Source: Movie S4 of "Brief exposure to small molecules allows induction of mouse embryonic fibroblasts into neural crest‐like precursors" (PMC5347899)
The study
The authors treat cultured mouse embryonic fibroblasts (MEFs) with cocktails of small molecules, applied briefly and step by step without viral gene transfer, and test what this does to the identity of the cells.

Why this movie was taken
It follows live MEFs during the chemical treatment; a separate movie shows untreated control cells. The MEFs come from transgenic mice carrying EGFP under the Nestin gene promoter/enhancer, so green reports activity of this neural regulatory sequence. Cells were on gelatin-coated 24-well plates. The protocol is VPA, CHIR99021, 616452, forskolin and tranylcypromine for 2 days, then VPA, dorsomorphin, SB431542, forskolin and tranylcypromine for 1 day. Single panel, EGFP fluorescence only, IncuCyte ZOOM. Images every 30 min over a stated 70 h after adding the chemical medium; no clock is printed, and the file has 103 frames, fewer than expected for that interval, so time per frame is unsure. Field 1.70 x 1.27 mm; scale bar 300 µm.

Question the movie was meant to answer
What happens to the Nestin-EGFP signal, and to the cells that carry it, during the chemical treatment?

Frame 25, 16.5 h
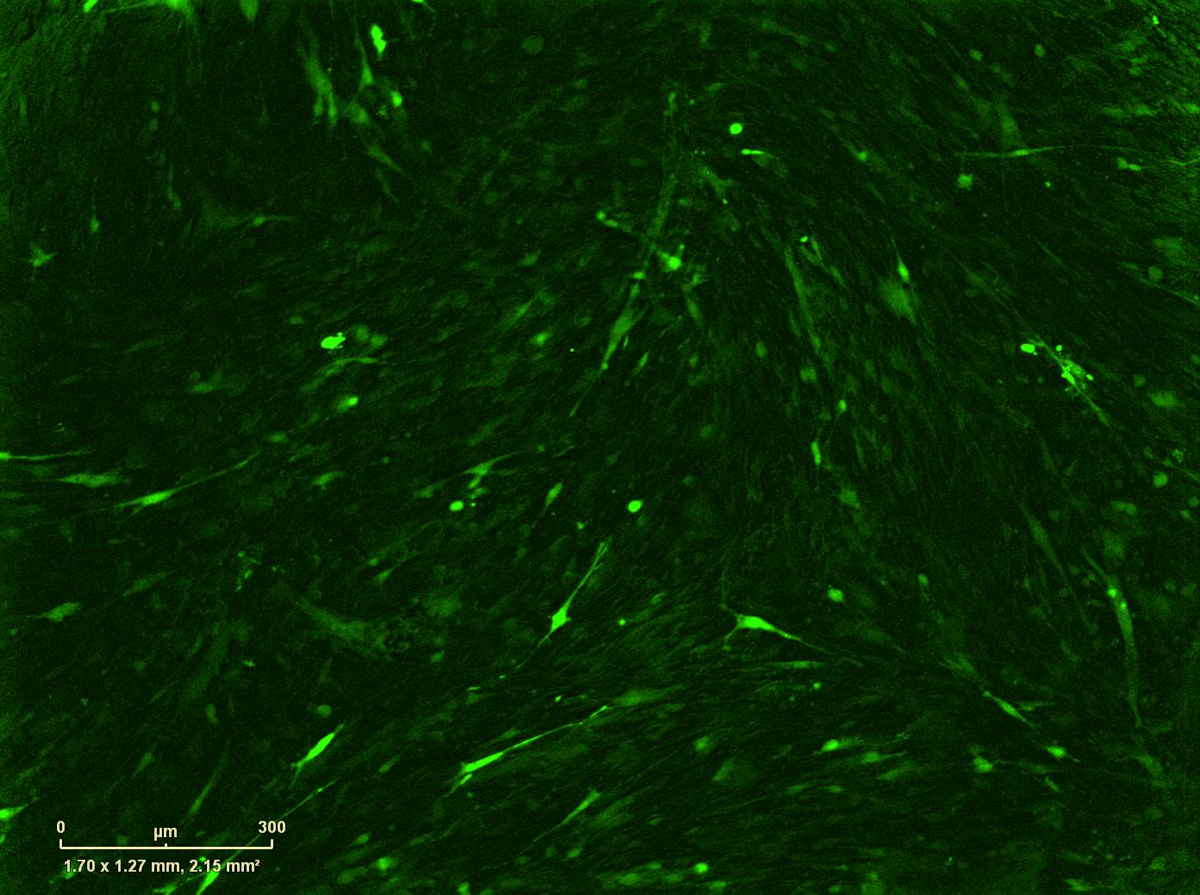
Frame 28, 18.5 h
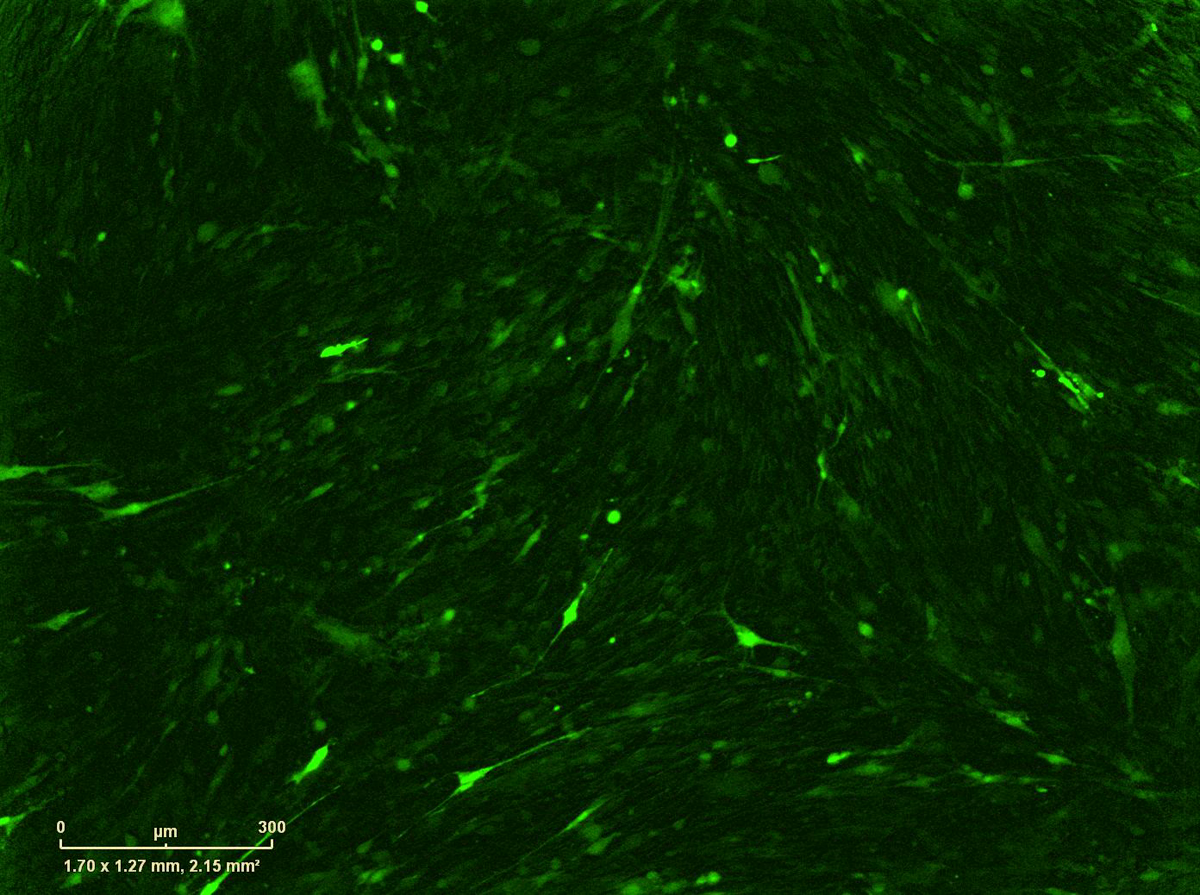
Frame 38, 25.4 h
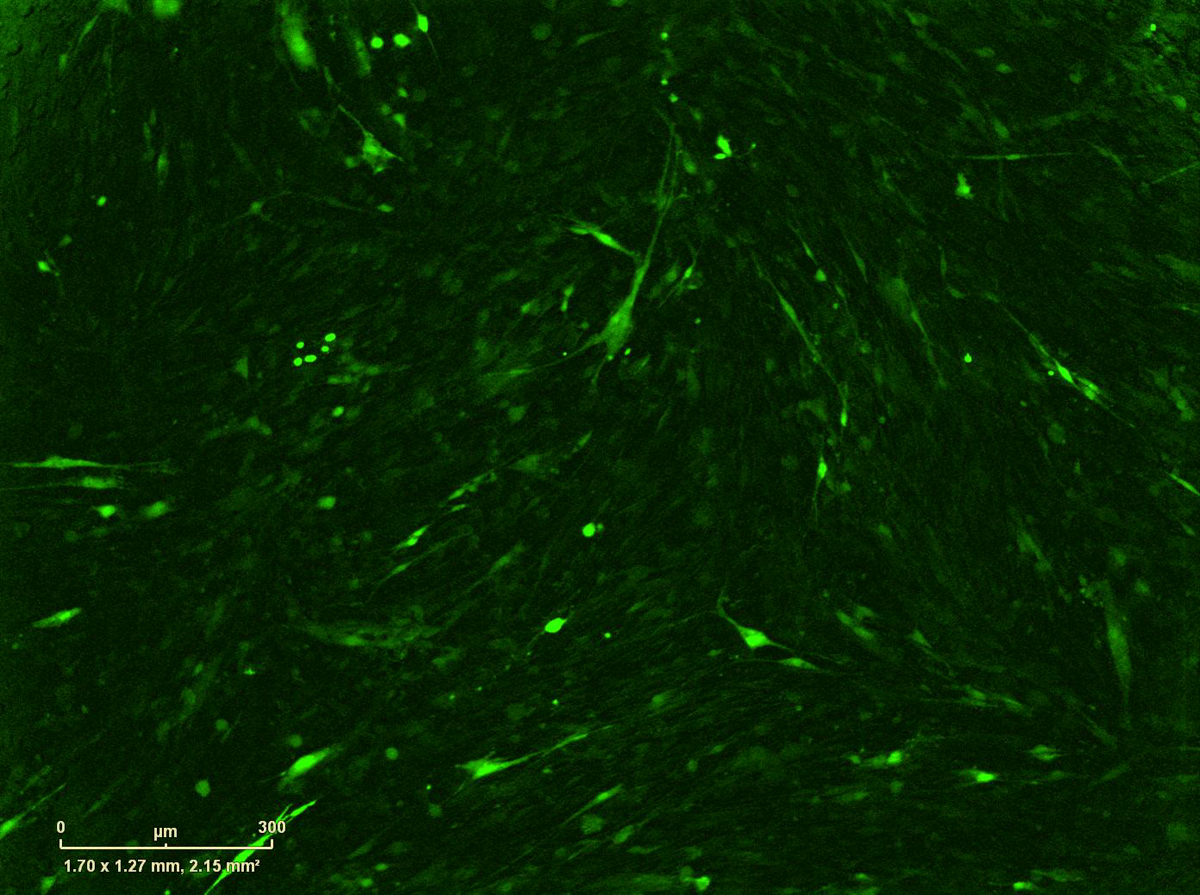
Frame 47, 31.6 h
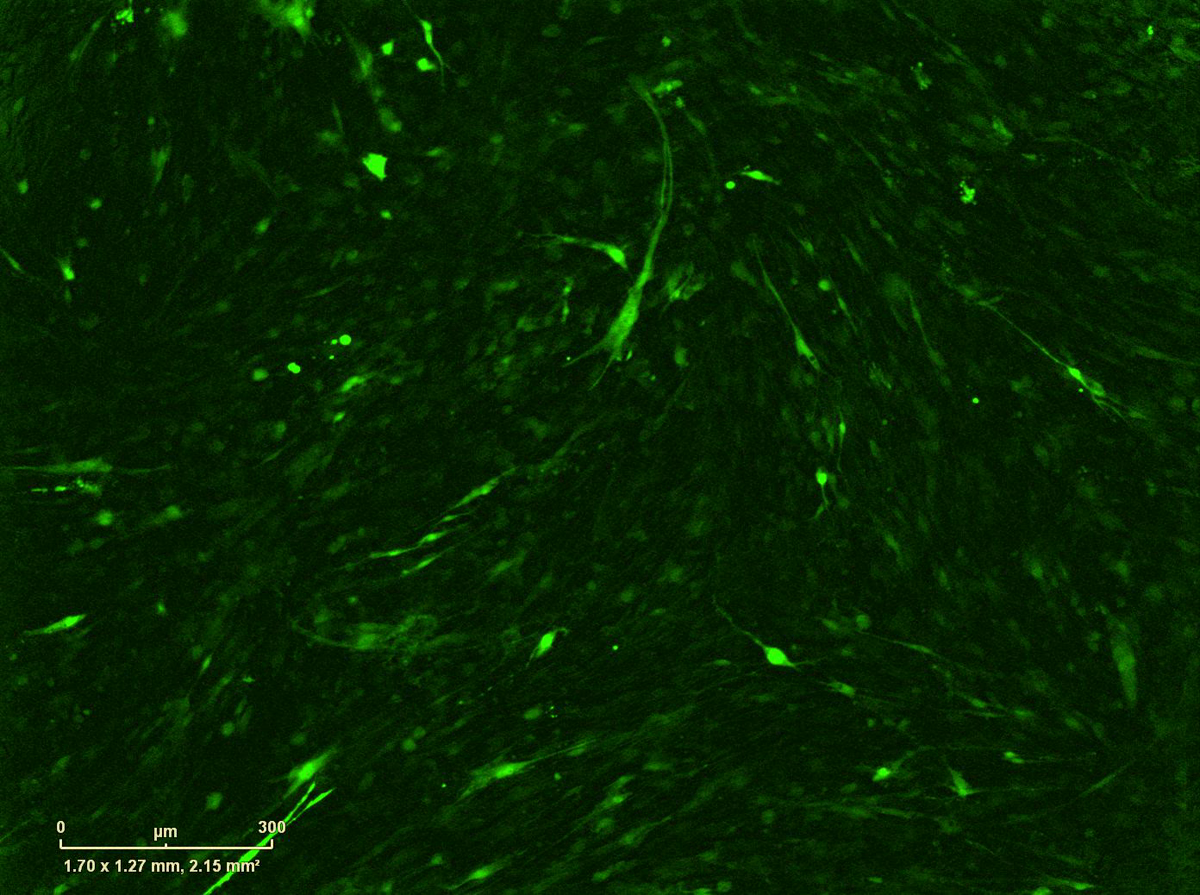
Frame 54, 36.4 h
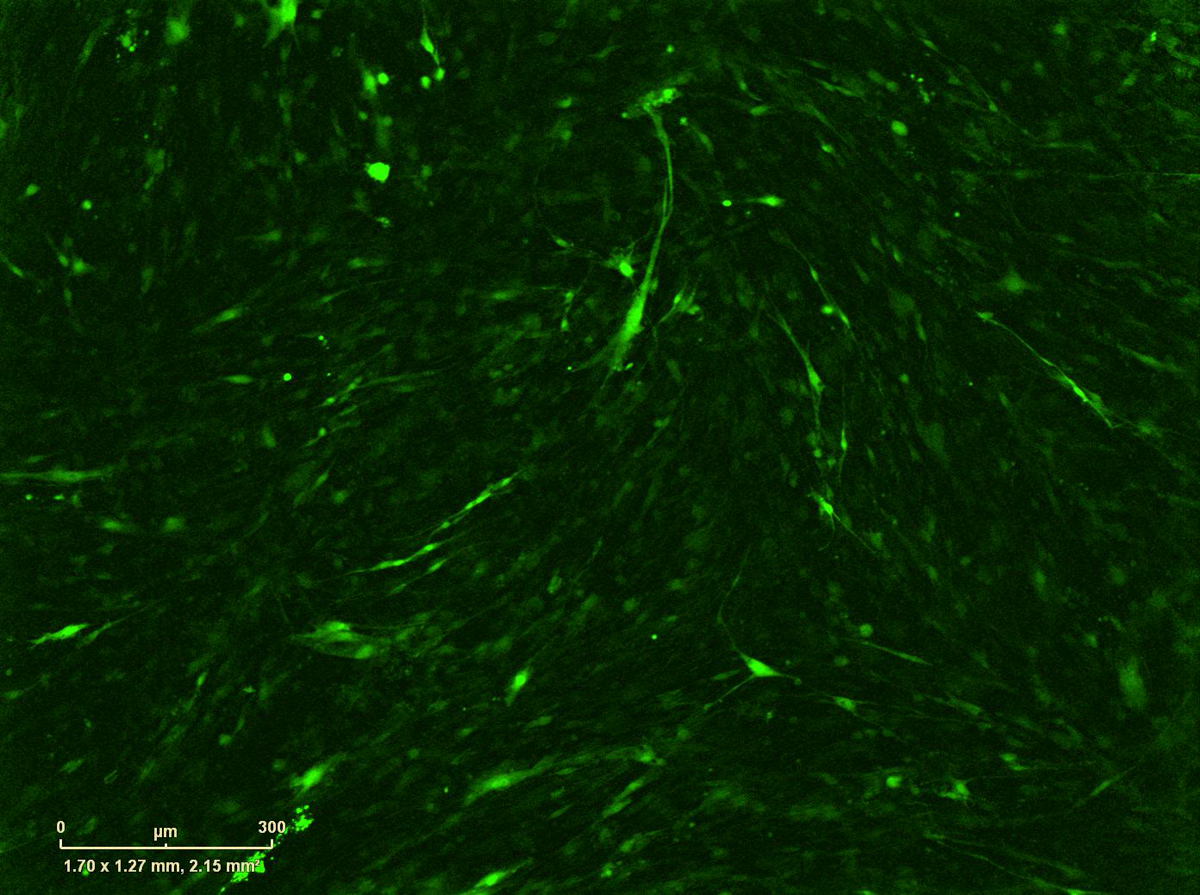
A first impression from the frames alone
Nestin-EGFP-bright cells gather at the apex and limbs of an arch in the fibroblast alignment, while the area under the arch stays dim. Frames: the streams curve over the field centre like a comet head. From about 14 h the broad spindle and a growing group of small spiky bright cells occupy the apex. A bright chain marks one limb and a branched bright group the other, while the area between them stays comparatively dim to 70 h. Established: crowded fibroblasts order like a nematic, and comet-shaped orientation defects concentrate stress and can collect or expel cells in other cultures, including neural progenitors. Inference: tissue mechanics or local density, as well as drug exposure, may set where reporter-bright cells collect or switch on. The notes treat induction as scattered and do not link it to this geometry. One field cannot exclude coincidence.

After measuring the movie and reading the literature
Bright reporter cells cluster where fibroblast streams bend
In one drug-treated field, cells with the brightest neural reporter became concentrated around a stable comet-shaped fault in the fibroblast alignment that was there from the start, but this held at only one of four such faults measured, so a causal link is untested.

What was not tested comes first. Whether tissue geometry causes the reporter to come on needs many stable alignment faults, a true count of nuclei, and imposed faults or a stress readout. These files offer one lasting comet-shaped fault and a single green channel. Where the rule could be tried elsewhere it failed: 1 of 4 comet-type (+1/2) sites measured became enriched, none in the control, and one trefoil-type (-1/2) site in each movie was enriched at some time. The control has no lasting comet core, so it is a weak comparison.

What is seen is solid for this one field. Crowded fibroblasts line up like grain in wood, and here the grain bends round a +1/2 fault in all 11 windows sampled, from the first frame, even with bright cells masked out. The brightest 2% of pixels are ordinary there at frame 1 (0.89x) and about threefold at frame 102; random sites do as well in 1-4% of cases from frame 31. Those figures are not corrected for having chosen the site by eye. Fourteen bright objects lie there at the end against 6.6 expected, and the area under the arch falls to 0.13-0.40x. Per-frame display scaling and stage jumps do not explain it.

How the group forms was tested further. Of 68 bright apex objects in five windows, 66 could be followed back 12 frames and 65 were already inside the zone. Inflow is not above field noise. So the word 'gather' fits badly, at least after frame 27: cells already there mostly brighten. Crowding explains less than I first thought. The number of green spots is unusual in 3 of 11 windows, while the share that are bright is unusual in 5 of 11, including the last. A stricter brightness cut passes in only 2 of 11. Green spots are not nuclei, divisions were not scored, and the tracker was not checked on a known fast cell.

The paper reports whole-field induction and names proliferation, higher expression and new positive cells. Its Fig. 3A appears to show this field; a text search for alignment or mechanics found nothing.

The nearest opened paper shows stable +1/2 faults concentrating myoblast fusion without extra density. Stacking at stalled faults and fibroblast crowding at imposed positive faults are also known; glioma cells differ. What is left is one example with a progenitor reporter. Coincidence remains the likeliest single reading, at about half.

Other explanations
1. COINCIDENCE (about 50%). For: one lasting core, picked after looking; 1 of 4 +1/2 sites. Against: no enrichment at frame 1, then the 2% measure stays at p 0.013-0.040 in frames 31-102.
2. DENSITY, LAYERING OR CLONAL GROWTH (about 30%). For: excess green peaks at frames 51-71 (p 0.012-0.033); published stacking at stationary +1/2 cores; the paper names proliferation. Against: peak number is ordinary in the other 8 of 11 windows, including frames 81-101 (p 0.30-0.43), while bright share stays high. Green peaks are only a proxy for nuclei; divisions were not scored.
3. COLLECTION BY MIGRATION. For: early drift at the core (-0.46, 0.98 px/frame) points to the comet tail. Against: 65 of 66 tracked objects were already inside 12 frames earlier; divergence is within field noise. Movement before frame 27 was not tracked.
4. DIRECT MECHANICAL SWITCHING (about 12%). Compatible with on-the-spot brightening; stress, YAP and cause untested.
5. FIELD DRAWN BY THE BRIGHT CELLS. Rejected: masking them leaves the core.
6. DISPLAY OR STAGE ARTEFACT. Rejected by ranks and registration.

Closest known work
NEAREST: PMC13594122 (opened): stable +1/2 defects in primary myoblasts concentrate fusion, linked to compressive stress and not to density. Same: stable +1/2 cores, tailward flow, a fate-related event at the core. Differs: muscle, many defects, stress measured.
PMC10019763 (opened): C2C12 cells accumulate and stack at stationary +1/2 defects; no reporter.
PMC10372565 (opened): fibroblasts on ridges imposing +1/-1 defects; denser at +1, explained by division, no clear inflow; no reporter.
PMC12247727 (opened): glioma; density lower by about 7% at +1/2 and 11% at -1/2, so accumulation is not universal. Kawaguchi et al. 2017 (neural progenitors) known only as cited; not opened.
LEFT AS NEW: a Nestin-EGFP reporter in drug-treated fibroblasts, one core in one field. Searches 24, 25, 30, 31 returned no reprogramming study tied to alignment defects.

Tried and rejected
General rule 'bright at +1/2, dim at -1/2': rejected, 1 of 4 +1/2 sites; one -1/2 in each movie is enriched at some time, and the main -1/2 is depleted only late (0.49-0.63x frames 71-102, about 1x at 11-51). Crowding as main cause: weakened, peak number passes in 3 of 11 windows. Inflow: not above field noise after registration; the unregistered flow map hit its shift limit. 'Top 60 peaks' dropped because one spindle gives several peaks. First orientation run gave no output. The spindle-mask trace uses a mask drawn at frames 61 and 102, so a rise is partly built in.

